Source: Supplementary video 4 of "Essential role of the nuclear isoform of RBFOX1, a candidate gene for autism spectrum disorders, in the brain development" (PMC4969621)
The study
The authors use in utero electroporation to knock down the nuclear isoform of Rbfox1 (Rbfox1-iso1) in cells lining the ventricle of embryonic mouse cortex, then examine the position, movement and shape of the neurons these cells produce.

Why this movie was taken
It shows knockdown neurons in the cortical plate; a separate movie shows control neurons there. Cortices were electroporated at E14.5 with an EGFP plasmid and the knockdown vector pSuper-mRbfox1-iso1#1; coronal slices (250 µm) were prepared at E16.5 and cultured under a confocal microscope. Green is EGFP, filling electroporated cells; other cells are unlabelled. Single panel. Each frame merges about 10 focal planes (about 50 µm depth). Slices were imaged every 8 to 15 min for 24 h; the exact interval and span of this clip are not given. No clock or scale bar is visible in the frames supplied. A white arrowhead marks a cell; its meaning is not stated. The direction of the brain surface is not labelled.

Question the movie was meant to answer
How do Rbfox1-iso1 knockdown neurons move and change shape over time within the cortical plate?

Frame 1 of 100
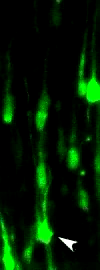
These are young excitatory neurons, born around E14.5, partway through their climb across the cortical plate. Such neurons normally travel by locomotion: a leading process extends along a radial glial fibre toward the pia, the centrosome and a cytoplasmic swelling advance into it, and dynein on microtubules, with actomyosin contraction behind, pulls the nucleus forward in jumps. Rbfox1-iso1 is a nuclear splicing regulator, so its loss would probably act indirectly, through altered transcripts for cytoskeletal, adhesion or signalling proteins. The movie tests whether depleted neurons can still keep this cycle going and hold a bipolar shape.

At the start, the neurons are already polarised. EGFP fills spindle-shaped somata lying in parallel, many drawn out into a tapering process on the same side, which is probably the leading process and so probably points to the pia. The cell body at the arrowhead is fuller and more angular than the rest, with a stout process on that side and a fainter one parallel to it, so it may be more than one overlapping neuron. The thinner process behind it could be a trailing process or early axon, or the leading process of a neuron following behind. Knockdown has therefore not abolished bipolar polarity in these cells; whether they are advancing, pausing or stalled cannot be judged from one time point.

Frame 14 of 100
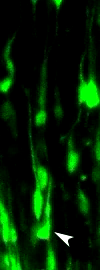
Locomotion is still running in some knockdown neurons while close neighbours stay put. The bright mass at the arrowhead has resolved into two cells: a spindle-shaped soma slid out of it along a long, thin leading process, slowly at first and then clearly detaching late in the interval. The other soma stayed near the arrowhead, compact and angular, with its own process still reaching the same way. Two parallel processes were visible before the somata parted, so these were probably overlapping neurons and not a dividing cell.

A neuron farther ahead also moved its soma forward by about one soma length, its leading process becoming thick and crooked, and a cell behind advanced too. This shared direction supports the tapered side being pial. Several somata between them barely moved despite keeping leading processes, so polarity alone does not ensure nuclear advance. They may simply be between jumps; whether knockdown prolongs such pauses needs the control movie.

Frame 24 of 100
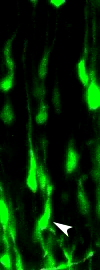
The knockdown neurons still perform the two-step jump of locomotion, each on its own schedule. In the tight pair farther ahead, one neuron's leading process thickens just in front of its soma, and then the soma slips forward quickly at the end of the interval, separating from a partner that stays put. That order fits a cytoplasmic swelling filling first and the nucleus being pulled in after, though EGFP shows neither nucleus nor centrosome.

The neuron that left the arrowhead site moves more smoothly. Its leading process extends well ahead while its soma glides past a stationary neighbour.

The arrowhead neuron lags: a bulge in its process merges with the soma, which then stretches into it but gains little ground. It is therefore slow rather than arrested. A farther neuron keeps its soma in place despite a dilated segment ahead, possibly a second, overlapping cell.

A branched process also grows in behind, across the migration axis. Its parent cell is unseen, so it cannot yet be called a knockdown effect.

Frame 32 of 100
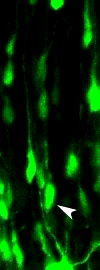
The arrowhead neuron ends its long pause with a nucleus-sized jump, so its locomotion cycle still works under knockdown. Its soma first stretches into the leading process while its rear barely moves. The rear then pulls free, the soma merges with the swelling ahead, and the cell shortens into a compact oval beside its neighbour. This is probably nuclear traction toward the swelling, followed by rear contraction. A dimmer profile left behind is probably another cell.

Farther ahead, the neuron that left its partner keeps climbing fast, while the partner stays put. The neuron that first left the arrowhead site now gains little, and a fine trailing process shows behind it. In another neuron ahead, the thick, crooked process pinches in the middle and leaves a compact swelling in front of the soma, and both edge forward. This looks like a swelling formed in the cell's own leading process, although a second overlapping neuron is still possible.

The branched process's parent is now visible: a large, bright soma with several branching processes, unlike its bipolar neighbours. It may be a multipolar knockdown neuron, but EGFP cannot establish its identity or the cause.

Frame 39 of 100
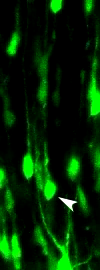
The knockdown neurons split between jumping and pausing. In one file ahead, a soma and the swelling in front of it fuse within a single frame step, then shorten into one oval where the swelling had been. This favours a nucleus pulled into a swelling of its own leading process over two overlapping cells. The fast climber ahead keeps advancing, leaving its former partner behind.

The arrowhead neuron draws in its rear early, probably by actomyosin contraction, while its front holds; it then sits compact with a narrow process ahead. The neighbour that first left this site also rounds up without advancing, so both have paused with their leading processes intact.

The branched cell reorganises. Its longest forward branch brightens and thickens, while the sideways branch thins. A second forward process appears beside it and briefly carries an enlarged, growth-cone-like tip that advances quickly; it seems to join the branched soma, but a dim process running alongside could belong to another neuron. The cell may be shifting toward radial alignment, though it has not settled on one leading process.

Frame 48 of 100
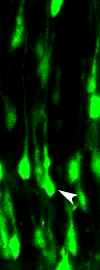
The branched cell loses its longest forward branch while a bipolar neighbour climbs past it. The branch stays continuous at first, then thins and breaks into faint beads, leaving its soma with short, ragged stubs. That is probably pruning by cytoskeletal disassembly, although drift out of the imaged depth could contribute. Much of the signal along its other forward branch is the passing neuron's leading process, which thickens before its spindle-shaped soma rises quickly into it and then slows.

The arrowhead neuron is probably preparing another jump. A swelling builds in its leading process and stays put while the soma narrows toward it, but the rear barely advances, so the nucleus has probably not been pulled through. A similar bulge sits ahead of a stationary soma farther on, though that could be a second cell. The neuron that first left the arrowhead site remains paused. Knockdown neurons thus still form swellings, but nuclear movement follows after variable delays.

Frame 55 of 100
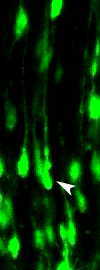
The arrowhead neuron draws its cell body toward the waiting swelling without finishing the jump. Its rear creeps forward while the bulge ahead holds its place, so the gap between them shortens and the soma narrows. This fits slow nuclear traction with rear contraction, though EGFP cannot show the nucleus. Its paused neighbour barely moves.

Other neurons move at different tempos. A dim neuron behind climbs quickly beside a stationary partner, then holds. Far ahead, another pulls in its rear and becomes broader, with a fine trailing process behind it. The bulge ahead of the large stationary soma moves away along a thin strand, making a separate, slender neuron more likely, though a travelling swelling remains possible.

Beside the recently passing neuron, a thick forward process rises from the branched cell's position and ends in a swelling. The branched cell may be rebuilding a leading process after its earlier branch loss, or a hidden second neuron may be emerging; the merged depth leaves both open.

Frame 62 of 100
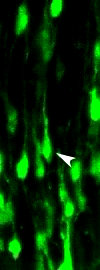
The arrowhead neuron completes the jump it had been preparing. Its rear first closes on the waiting swelling, the constriction between them fills, and the rear then empties forward within a frame or two, leaving a faint ragged remnant and a single oval soma where the swelling had stood. Its rear gains more than one soma length within about seven frames, after a much longer wait. This is the order expected if dynein draws the nucleus into the swelling while actomyosin squeezes the rear, though EGFP shows neither. The soma then creeps forward, tapering into its leading process, and pulls clear of a dim neighbour that stays put. Knockdown has thus not blocked nuclear translocation here. The bright neuron alongside remains paused.

Behind, the neuron that had been passing the branched cell also jumps. Its spindle-shaped soma lengthens into the leading process and then shortens into a rounded body about one soma length ahead, where a new swelling soon forms in front of it. The club-tipped process that the branched cell's position had raised beside it thins and fragments within a few frames, so that process did not become a stable leading process. A thick shaft lengthens above the large soma, which stays in place; it probably combines a process of that cell with the climber's trailing process.

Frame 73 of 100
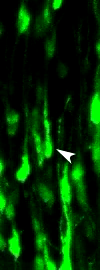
The neuron that climbed past the branched cell makes another clear two-step jump, so repeated locomotion is not confined to the arrowhead neuron. Its rounded soma stretches into the swelling already waiting ahead, the gap fills, and the pair fuse into one oval at the swelling's position within a few frames. It then holds place and finally lengthens into its leading process. The swelling and the body behind it therefore probably belonged to one bipolar neuron. The thick strand behind may be this neuron's trailing process overlapping a process from the large soma, which stays put.

The arrowhead neuron is between jumps: a swelling forms early in its leading process and later elongates, but the soma gains almost nothing. Its dim neighbour, stationary before, now creeps forward alongside. The bright paused neuron still does not advance, although the base of its leading process thickens late. Knockdown neurons thus keep assembling swellings, with translocation following unevenly.

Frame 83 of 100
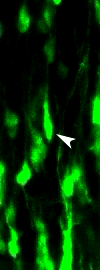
The arrowhead neuron starts another jump, so its locomotion cycle repeats under knockdown. The neck between soma and swelling fills first, making one long body; its rear creeps and then draws forward faster, leaving a tapered spindle more than half a soma length ahead and still moving. This fits nuclear traction followed by actomyosin contraction, neither of which EGFP shows.

A dim oval neuron behind it moves faster: it fades, stretches into a long streak, then gathers as a brighter, compact body beside the dim neighbour. It probably squeezed its nucleus forward, though overlap with that neighbour and movement in depth add to the brightening.

The bright paused neuron does not follow. Its thickened leading-process base shrinks back and a fine trailing process shows behind, so that thickening was not commitment to a jump. The neuron that had climbed past the branched cell also stops advancing; its front widens until it overlaps a stationary neighbour, and the two begin to look like one two-lobed cell.

Elsewhere, a growth-cone-like tip advances quickly along a thin process of uncertain parentage, showing that process extension persists. The large soma's forward shaft thickens, with small side protrusions.

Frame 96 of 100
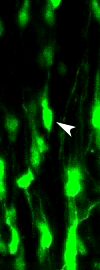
The large soma's forward shaft sends out a side branch, so this cell can still build new processes under knockdown. A short stub gains a bright, enlarged tip, probably a growth cone, extends slowly at first, then lengthens rapidly mid-interval and persists. The shaft may be the branched cell's own process or overlap another neuron's, so the branch's parent is uncertain, and without the control it cannot be called a knockdown defect.

The arrowhead neuron finishes its jump early in the interval: it draws in its tapered rear by a further third or so of a soma length, shortens and then holds. A swelling stands just ahead of a slight neck, so it is probably set for another cycle. Behind, a long, streaked neuron gathers into a compact spindle with thin processes ahead, consistent with its rear being squeezed forward.

The neuron in front of the shaft and the stationary neighbour it overlaps merge into one rounded outline. They were separate somata earlier, so the filling of the notch between them is probably overlap and not a nucleus entering a swelling; neither advances. The bright paused neuron becomes more angular and its trailing process strengthens, but it stays put. Uneven pausing, not lost motility, remains the pattern.

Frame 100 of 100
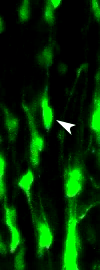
The arrowhead neuron ends the movie between jumps. The swelling ahead of its soma persists, but the rear gains almost nothing, so the nucleus has probably not moved again.

Behind it, the rearmost of the two dim neurons pushes cytoplasm forward: its leading process thickens and brightens, and its body lengthens alongside its neighbour while its rear stays put. This could be the loading step before translocation, though overlap in the merged depth adds to the signal. Farther back, a bent neuron thickens the base of its leading process without moving its soma; the dimmer body touching that process has long sat there, so it is more likely a second cell than a swelling. The bright paused neuron reshapes from angular to teardrop, aligned with its trailing process, without climbing.

A thin process ahead of the large shaft ends in a brighter, hooked tip, probably a growth cone turning; the side branch persists.

Over the whole movie, several knockdown neurons stay bipolar and can jump repeatedly, with uneven pauses. Paused neurons even slip back a little relative to the field, several by half a soma length or more, probably carried by the tissue. Whether the pauses are abnormal requires comparison with many control neurons.

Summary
Newborn cortical neurons climb by locomotion. In other work, a leading process extends along radial glia, a swelling forms in it, the nucleus elongates and is drawn in with dynein's help, and actomyosin contraction aids its advance (PMC5532600). EGFP shows only cell shape, so these motors are inferred. Timing is by frame, since the interval is unknown.

At frame 1 most knockdown neurons are already bipolar and parallel, with tapering processes probably facing the pia. By frame 14 two overlapping cells separate, one leaving ahead of the arrowhead neuron. The arrowhead neuron then jumps at about frames 27–34, 55–61 and 76–87, with variable waits while swellings form. It ends about five soma lengths ahead, still bipolar with another swelling in place. Some neighbours climb faster. One passes a large branched cell, jumps at frames 56–59 and 62–67, then stops beside a stationary neighbour. The bright neuron that left the arrowhead site stalls from about frame 32. The large cell behind loses a branch by frame 48, and a club-tipped process at its position collapses by about frame 58; a thick forward shaft there later bears a side branch (frames 83–96).

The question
Knockdown neurons in the cortical plate move in a saltatory, unsynchronised way. Their somata stretch toward a swelling, fuse with it, shorten, then pause (frames 27–34, 55–61, 62–67, 76–87). Most keep a bipolar shape throughout, while a few pause for long periods or carry branched processes (frames 32–48, 96). Nuclear translocation and leading-process formation are therefore not abolished.

The movie answers the descriptive question clearly for the arrowhead neuron and partly for the population, because overlapping cells blur some identities. In the control movie, which has the same frame count and size, the marked neuron climbs about twice as far, with fewer slow stretches. That fits slower migration after knockdown, but it compares one cell with one cell and assumes equal interval and scale. Control neurons also pause and carry branched processes, so neither feature alone is a knockdown defect. Many cells, a known interval and scale, and evidence of knockdown in each cell are still needed.

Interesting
1. Swellings can persist for many frames before the soma follows (arrowhead neuron, about frames 43–55). The slow step may be coupling or pulling the nucleus rather than forming the swelling. In other work, dynein or Lis1 loss slows migration with little effect on the swelling (PMC5532600), so this pattern has a precedent. Confidence is moderate for the delay and low for the cause. Label nucleus and centrosome, then compare swelling-to-jump delays in control, knockdown and rescued cells.

2. The bright paused neuron has a long leading process at frame 32, a shorter one at frame 73 and none obvious by frame 100, while its trailing process strengthens. It also slips back about half a soma length or more after frame 57, as other paused neurons do, so that retreat is probably passive. It may be losing its migratory polarity, or its process may have left the imaged depth. Confidence is low. Full z-stacks with later layer and maturation markers would test this.

3. The large cell prunes one branch, a second process at its position collapses, and its probable shaft later grows a side branch. It could be an arrested multipolar neuron or a neuron starting dendrite growth early. Confidence is moderate for the remodelling and low for its identity. Sparse labelling, identity markers and knockdown-resistant Rbfox1-iso1 would separate these.

